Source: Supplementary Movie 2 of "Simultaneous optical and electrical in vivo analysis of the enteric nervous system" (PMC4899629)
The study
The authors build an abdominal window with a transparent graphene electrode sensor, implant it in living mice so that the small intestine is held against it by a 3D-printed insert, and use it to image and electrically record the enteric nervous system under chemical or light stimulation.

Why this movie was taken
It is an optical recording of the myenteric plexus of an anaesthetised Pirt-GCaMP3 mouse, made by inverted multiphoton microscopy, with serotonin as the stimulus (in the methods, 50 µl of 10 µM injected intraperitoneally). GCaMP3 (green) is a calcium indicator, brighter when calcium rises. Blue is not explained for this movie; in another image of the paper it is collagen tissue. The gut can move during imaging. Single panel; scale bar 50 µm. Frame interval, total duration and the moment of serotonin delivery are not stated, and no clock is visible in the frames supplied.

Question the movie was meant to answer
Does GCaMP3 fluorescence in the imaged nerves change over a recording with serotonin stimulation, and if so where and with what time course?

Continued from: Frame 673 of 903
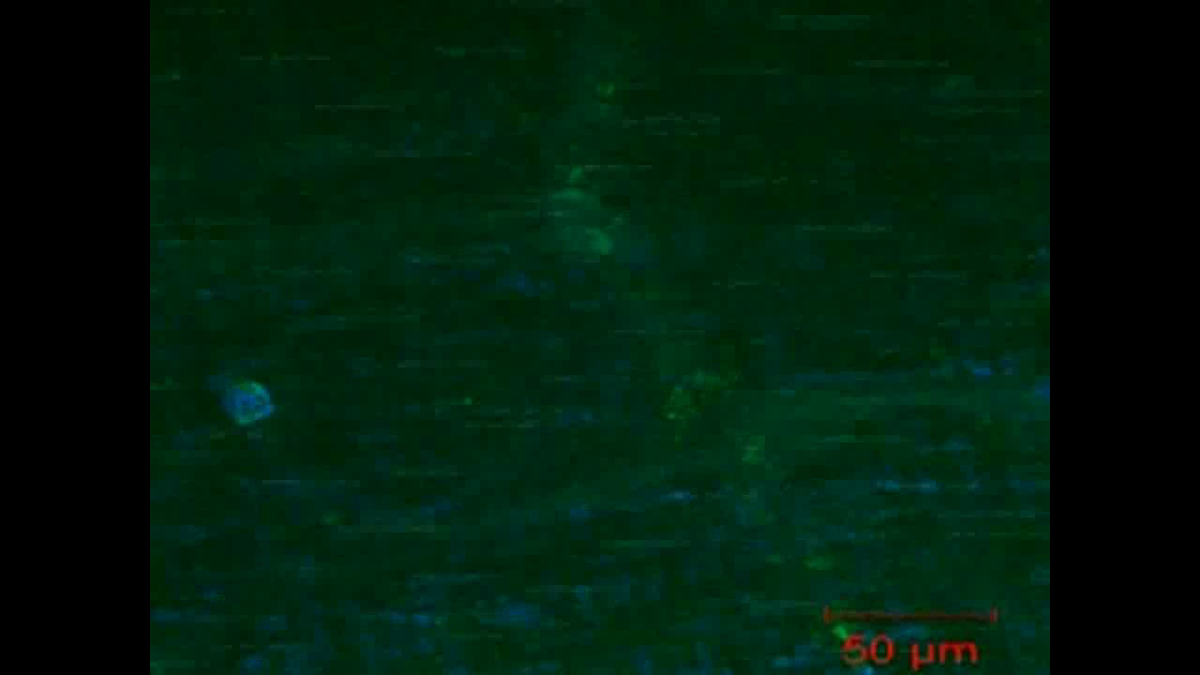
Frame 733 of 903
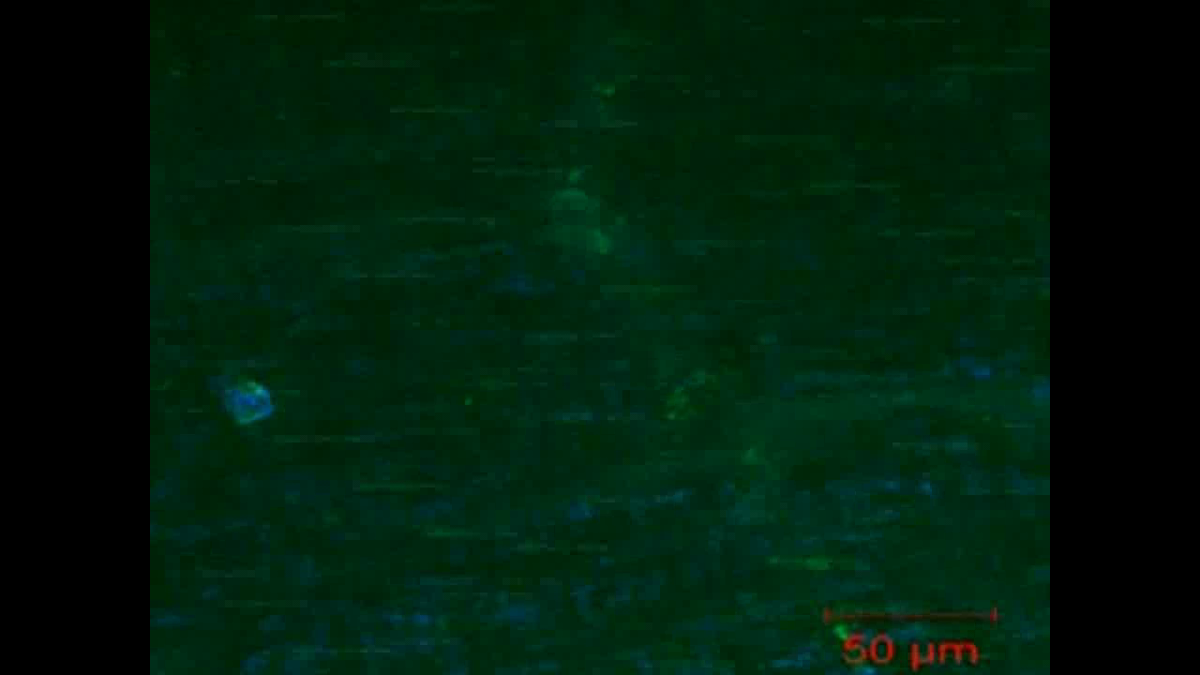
The myenteric nerves have settled at a low level: the network-wide fade has largely levelled off, and no spike, wave or renewed rise follows. The ganglion remains a faint two-lobed patch, with its brightest point at the edge of the lower lobe, and the thick bundle is only a haze. Small differences in the granules near the junction are no larger than their frame-to-frame flicker.

This steadiness suits nerves back at resting calcium, but equally a gut wall that has stopped drifting. The rounded body keeps its place and outline, so this plane is stable and probably close to the opening one. That body was missing when the mesh brightened, so the dim and bright phases were probably seen at different depths, and comparing them cannot measure a calcium change. The lower lobe's remaining bright point may be an autofluorescent granule rather than an active neuron. No serotonin response is evident here.

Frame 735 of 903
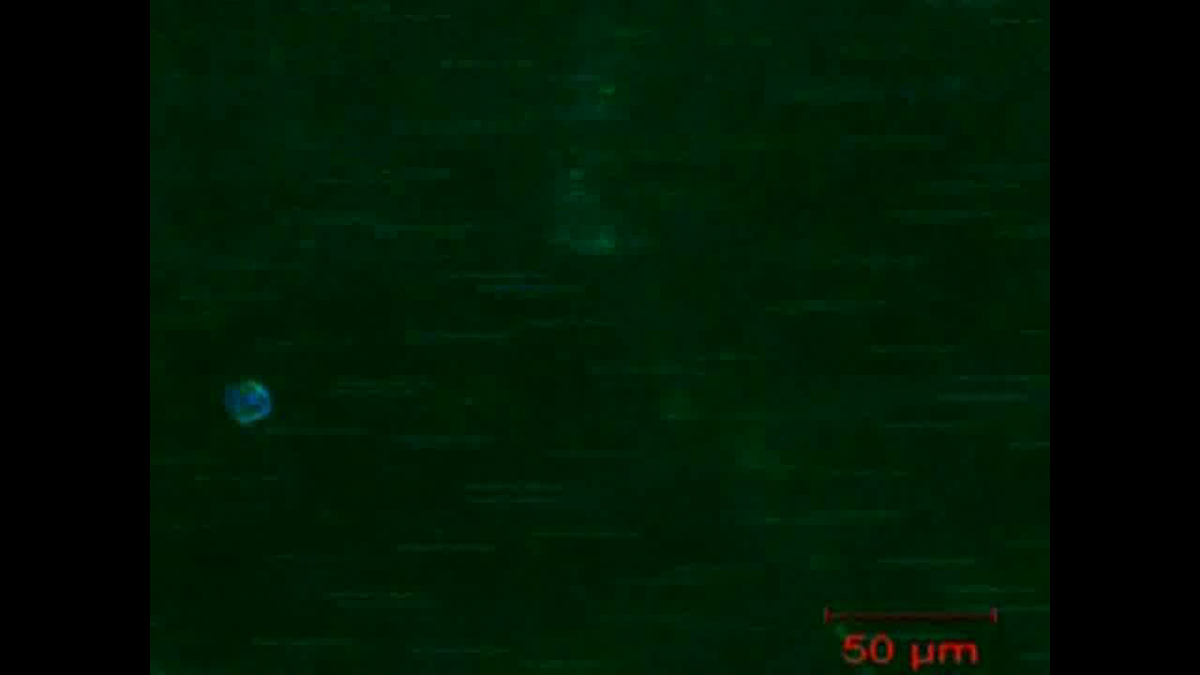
The gut wall probably jumps in depth while a single scan is being drawn, so this is not a calcium event. The edge scanned first keeps nearly its previous brightness, and from there the loss deepens steadily across the field until, at the opposite edge, second-channel signal is down by about four-fifths. Both channels and areas without labelled nerve fall together; calcium leaving neurons should dim GCaMP3 in the labelled cells, not the second channel and the background as well.

The rounded body keeps its place and nearly all its brightness, and its outline becomes cleaner. Excitation and detection are therefore intact, the tissue has not slid sideways, and the body must lie at a depth the plane still crosses after the surrounding tissue has left it.

The ganglion survives as a weak patch around its lower lobe, and the thick bundle is essentially gone. The granules near the junction shrink to a faint smudge along with their neighbours, as real tissue leaving the focus would. The dim nerves here are mostly out of focus and say nothing about resting calcium.

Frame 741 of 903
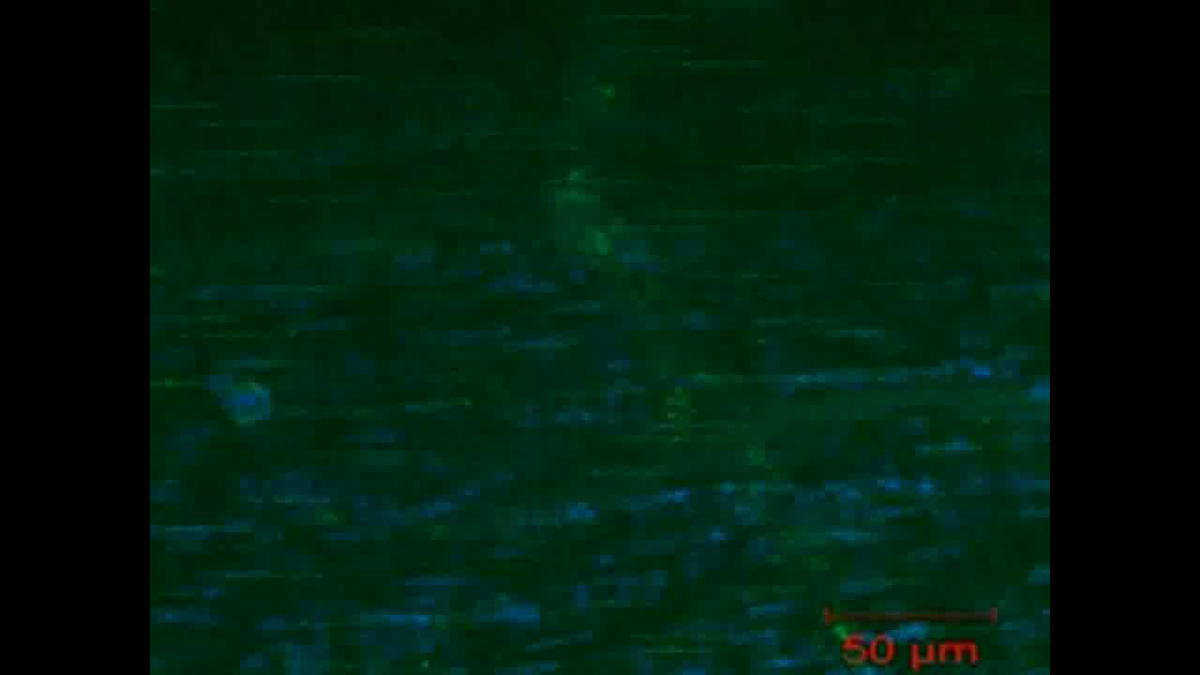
The gut wall probably swings back in depth and overshoots, bringing a fibrous layer into the imaged plane. First the ganglion and the tissue around it go almost dark while haze recovers along the opposite edge, so the previous excursion probably ended during the next scan and lasted about one scan in all. That image is held for a few video frames. Then, in the following scan, the second channel gains broken, nearly parallel streaks, strongest over the lower two-thirds, while the rounded body blurs and loses nearly half its brightness. The streaks are probably collagen, perhaps around muscle bundles, since the second channel dominates and GCaMP3 would not produce it.

The ganglion patch and the granules near the junction also brighten, but so does the background, so a calcium rise is not needed. The granules return exactly where they were, as fixed tissue would.

During the dark scan the body was sharp and the streaks absent; now the body is blurred and the streaks are strong. The two views therefore lie at different depths. An abrupt contraction or a breath could move the wall this way. Nothing ties it to serotonin.

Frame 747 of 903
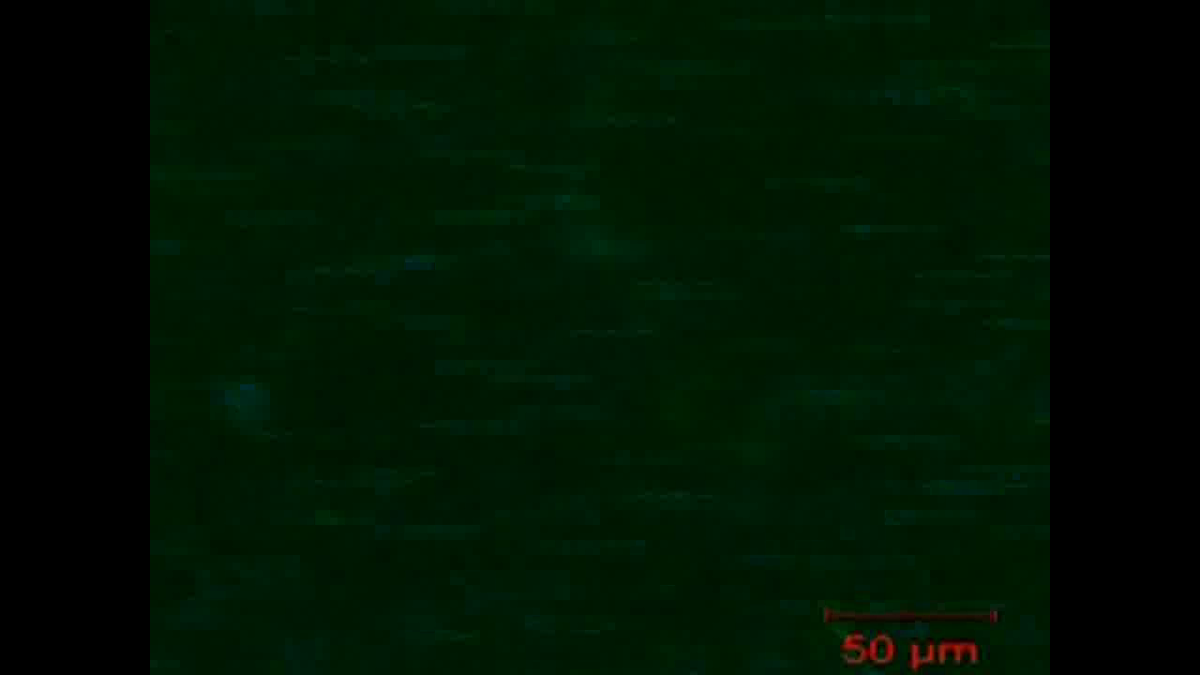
The fibrous layer passes out of the imaged plane almost as quickly as it entered, probably because the gut wall is still moving in depth. The collagen-like streaks dim first along the edge scanned last, while faint ones appear above the ganglion, and in the next scan nearly all of them disappear. Darkening that starts partway through a scan suits movement during the scan better than a tilted sheet, though both could contribute.

The ganglion fades to a faint haze and the granules near the junction are lost. Because the second channel and the unlabelled background fall too, this is not evidence of calcium dropping in the neurons. The rounded body remains only as a blurred, weak patch in its old position, arguing against a large sideways slide.

This darkness differs from that at frame 735, when the body stayed bright and crisp. The plane has now probably left the tissue on the other side, through the collagen-like layer and perhaps toward the gut surface, although lower excitation or detection could add to this second loss. No serotonin response can be judged here.

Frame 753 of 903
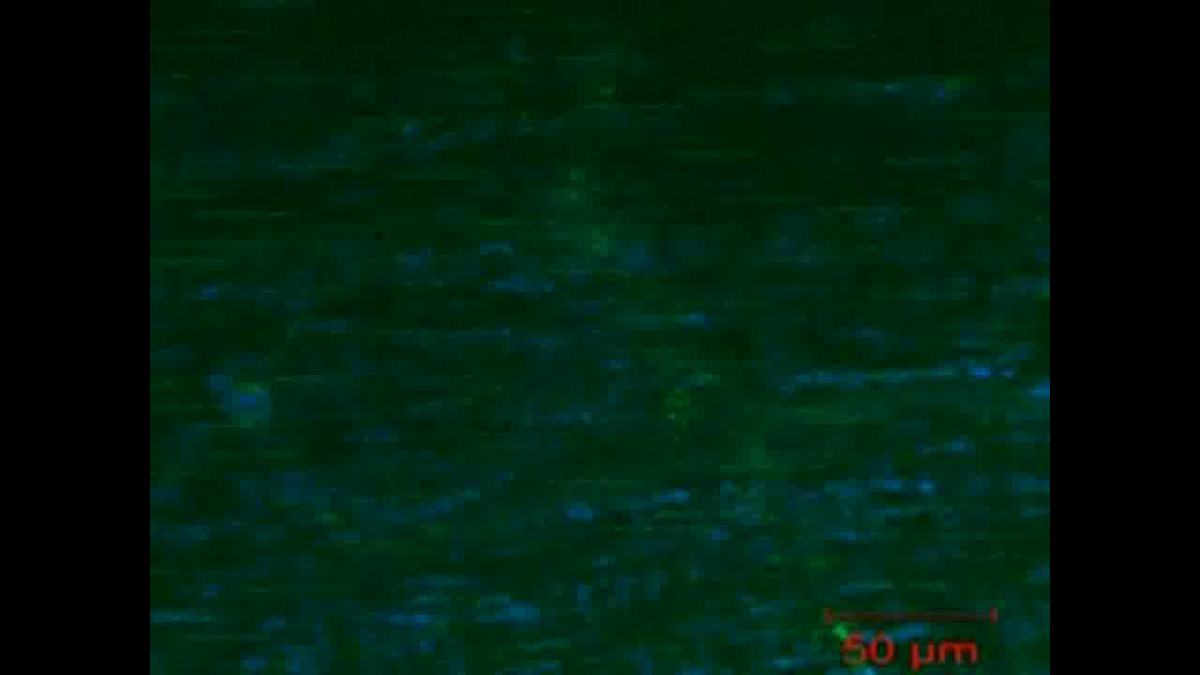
The gut wall has probably moved back in depth, returning the collagen-like layer to the imaged plane. Second-channel streaks reappear faintly in the lower field, hold almost unchanged for about four frames, then spread over most of it by the next scan. Each scan is shown for about three video frames, so the hold is one scan on display rather than still tissue, and the whole disturbance since frame 733 spans only about seven scans. Calcium events shorter than a scan could be missed.

The wall has now moved out, back, out on the other side and back again, after nearly 700 frames with no comparable jump. Regular breathing should have disturbed the earlier scans too, so an isolated deep breath, a muscle contraction or a body movement is likelier.

The two-lobed ganglion patch, the granules near the junction and the rounded body return in their old places, so the neurons have not slid sideways. Because collagen, rounded body and background brighten with them, recovered focus explains the rise better than calcium entry. Nothing here shows a serotonin response.

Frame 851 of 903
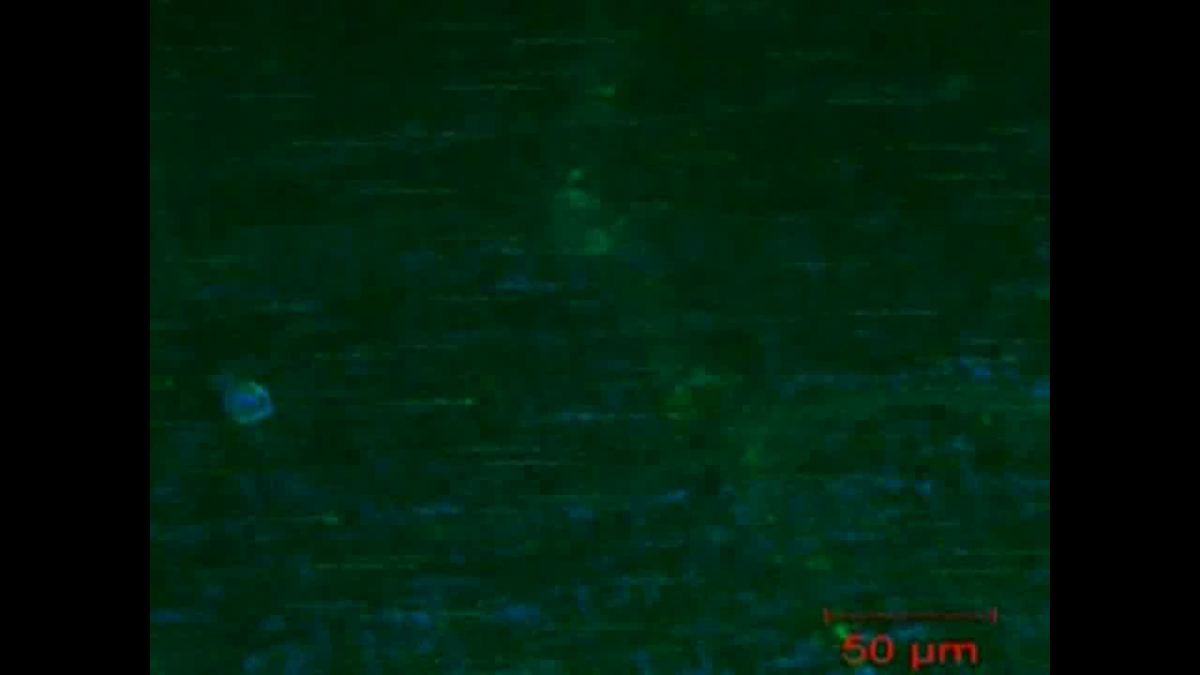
The gut wall has probably settled again, leaving the myenteric plexus dim but slightly better focused. The ganglion's two lobes become more distinct over the first third of the interval, then hold steady. The rounded body regains its crisp outline and rim even sooner, while the second-channel streaks fade. Recovered excitation would not dim one structure while strengthening others, so a small depth shift now explains the change better.

Taken alone, the ganglion's small rise could be calcium entering its neurons. However, the rounded body sharpens over the same period, the thick bundle does not return, and no spike or wave follows. The granules near the junction stay in place and only flicker.

A few second-channel streaks persist in place beside the junction, as collagen would, but the thinnest lines change position between frames, so I probably counted some scan noise as fibres. No serotonin response is evident.

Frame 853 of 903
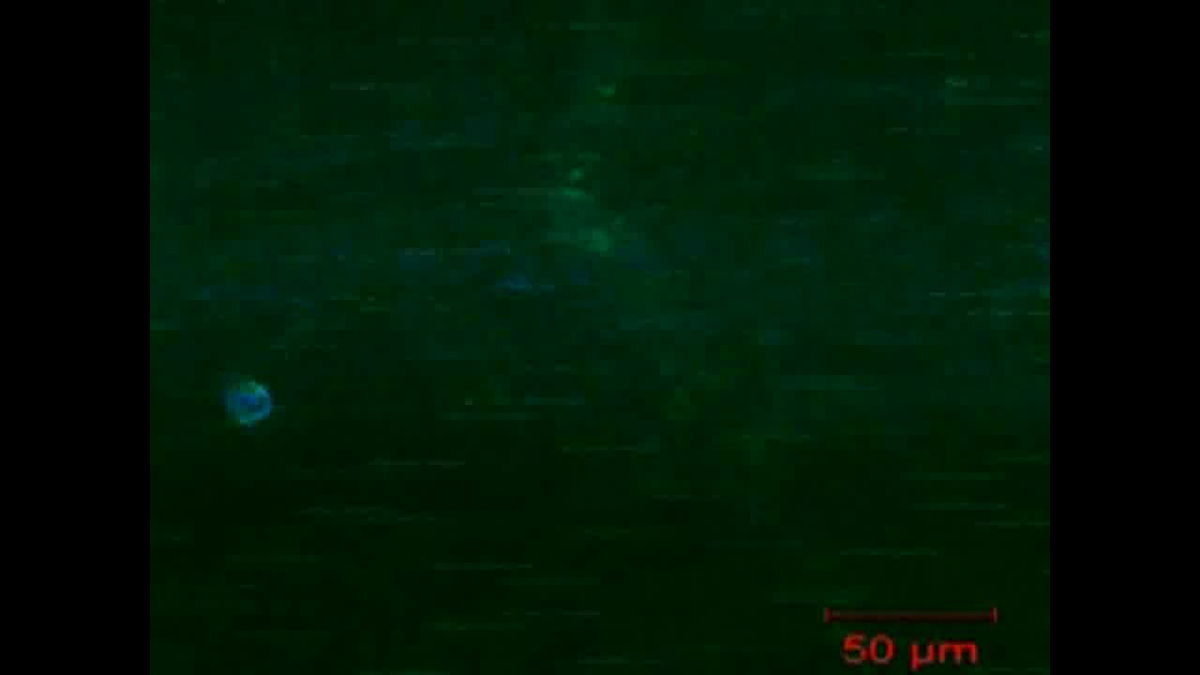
The gut wall probably jumps in depth again partway through a scan, as around frame 735, and the myenteric nerves show no calcium response. The half of the field scanned first, including the ganglion's two lobes, keeps its earlier brightness in both channels. Beyond that the signal falls away until the lower edge has lost nearly all its second-channel signal, and the granules near the junction fade almost completely.

Calcium leaving neurons would not remove second-channel texture or darken areas without labelled nerve. The rounded body keeps its position, rim and brightness although the field beside and below it darkens, so excitation and detection have not failed and the tissue has not slid sideways. The streaks beside the junction vanish with everything else at their level, which is what collagen leaving the plane would do.

The second-channel haze around and just below the ganglion is therefore mostly tissue imaged before the jump, not a new layer arriving. Nothing here points to serotonin.

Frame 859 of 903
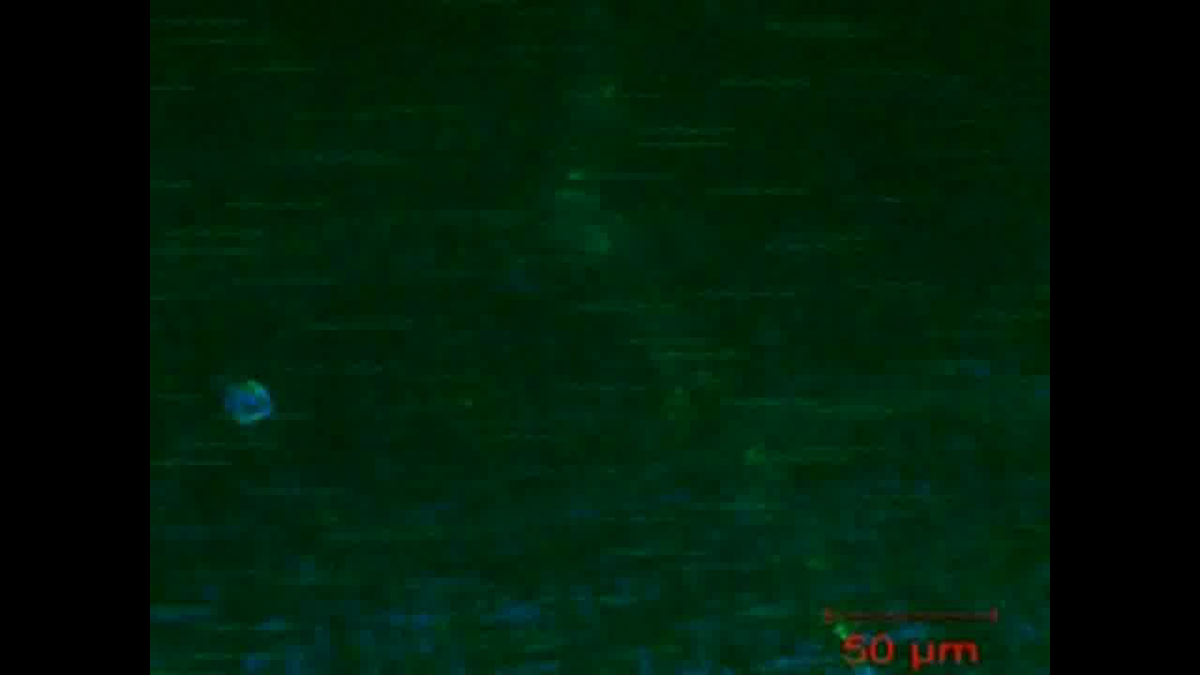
The gut wall probably completes a brief excursion in depth, leaving and re-entering the plane of the myenteric plexus. The held scan stays unchanged for about two frames. In the next scan the ganglion and the tissue around it go nearly dark while second-channel haze, probably collagen, recovers in the lower field. The dark zone has switched from the part scanned last to the part scanned first, as expected if the excursion began during one scan and ended during the next. By the end both lobes are back in place as a weak patch, although the haze is still weaker than before the jump.

Neurons losing and regaining calcium would not dim and restore the unlabelled background with them. The rounded body stays sharp throughout, arguing against sideways sliding or field-wide loss of excitation.

Granules near the junction reappear, and GCaMP3-channel puncta now continue obliquely beyond it to the lower edge, probably along a nerve strand. They emerge as the surrounding tissue returns, so they are not evidence of a serotonin response.

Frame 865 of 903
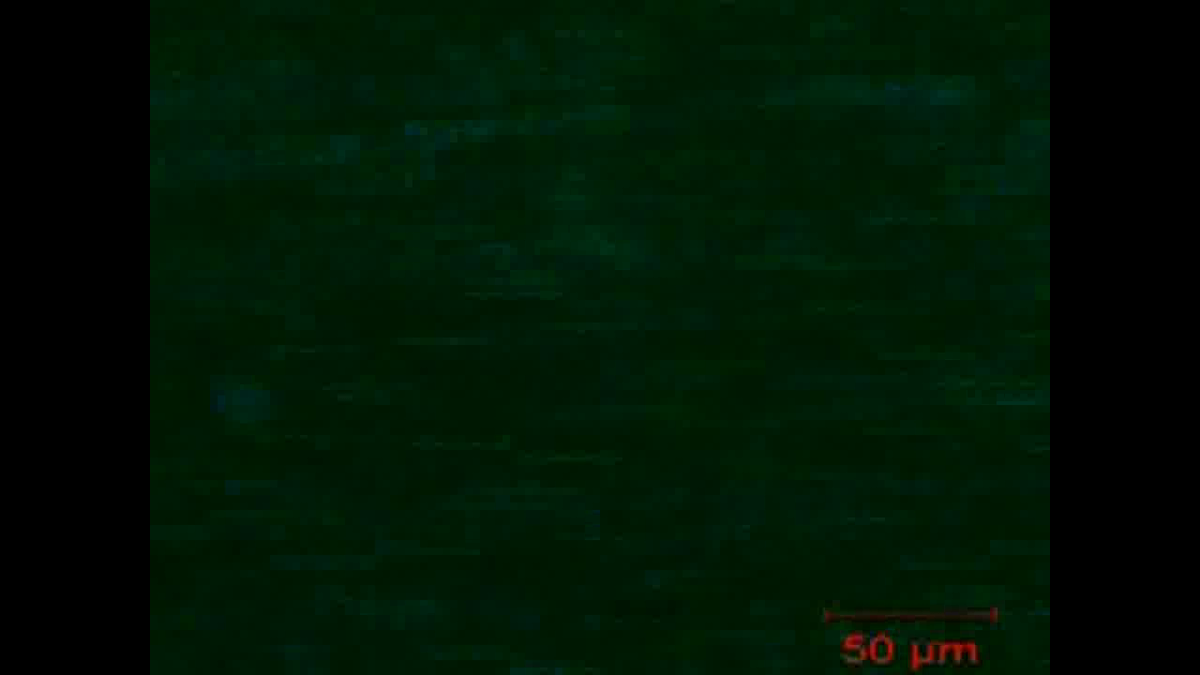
The gut wall probably moves in depth again, carrying a collagen-like layer through the imaged plane and then leaving the myenteric plexus out of focus. After a brief hold, second-channel streaks spread through most of the field while the rounded body blurs and the edge scanned last begins to darken. In the next scan most streaks vanish, leaving only faint ones above the ganglion.

The ganglion's two lobes survive the streaks, then collapse to a faint haze as the background and rounded body dim too. Calcium leaving neurons would not darken all of these together, though lower excitation or detection could add to the loss.

The order closely matches frames 733 to 747: a dark scan with a sharp body, then streaks with a blurred body, then near-darkness. The wall has thus made the same two-sided movement twice, as a repeated contraction or deep breath could cause. The images are not the same footage, because the position of each jump within the scan and the fine scan noise differ. The puncta beyond the junction weaken while the streaks are still strengthening, so they probably lie at a different depth from the collagen. No serotonin response can be judged here.

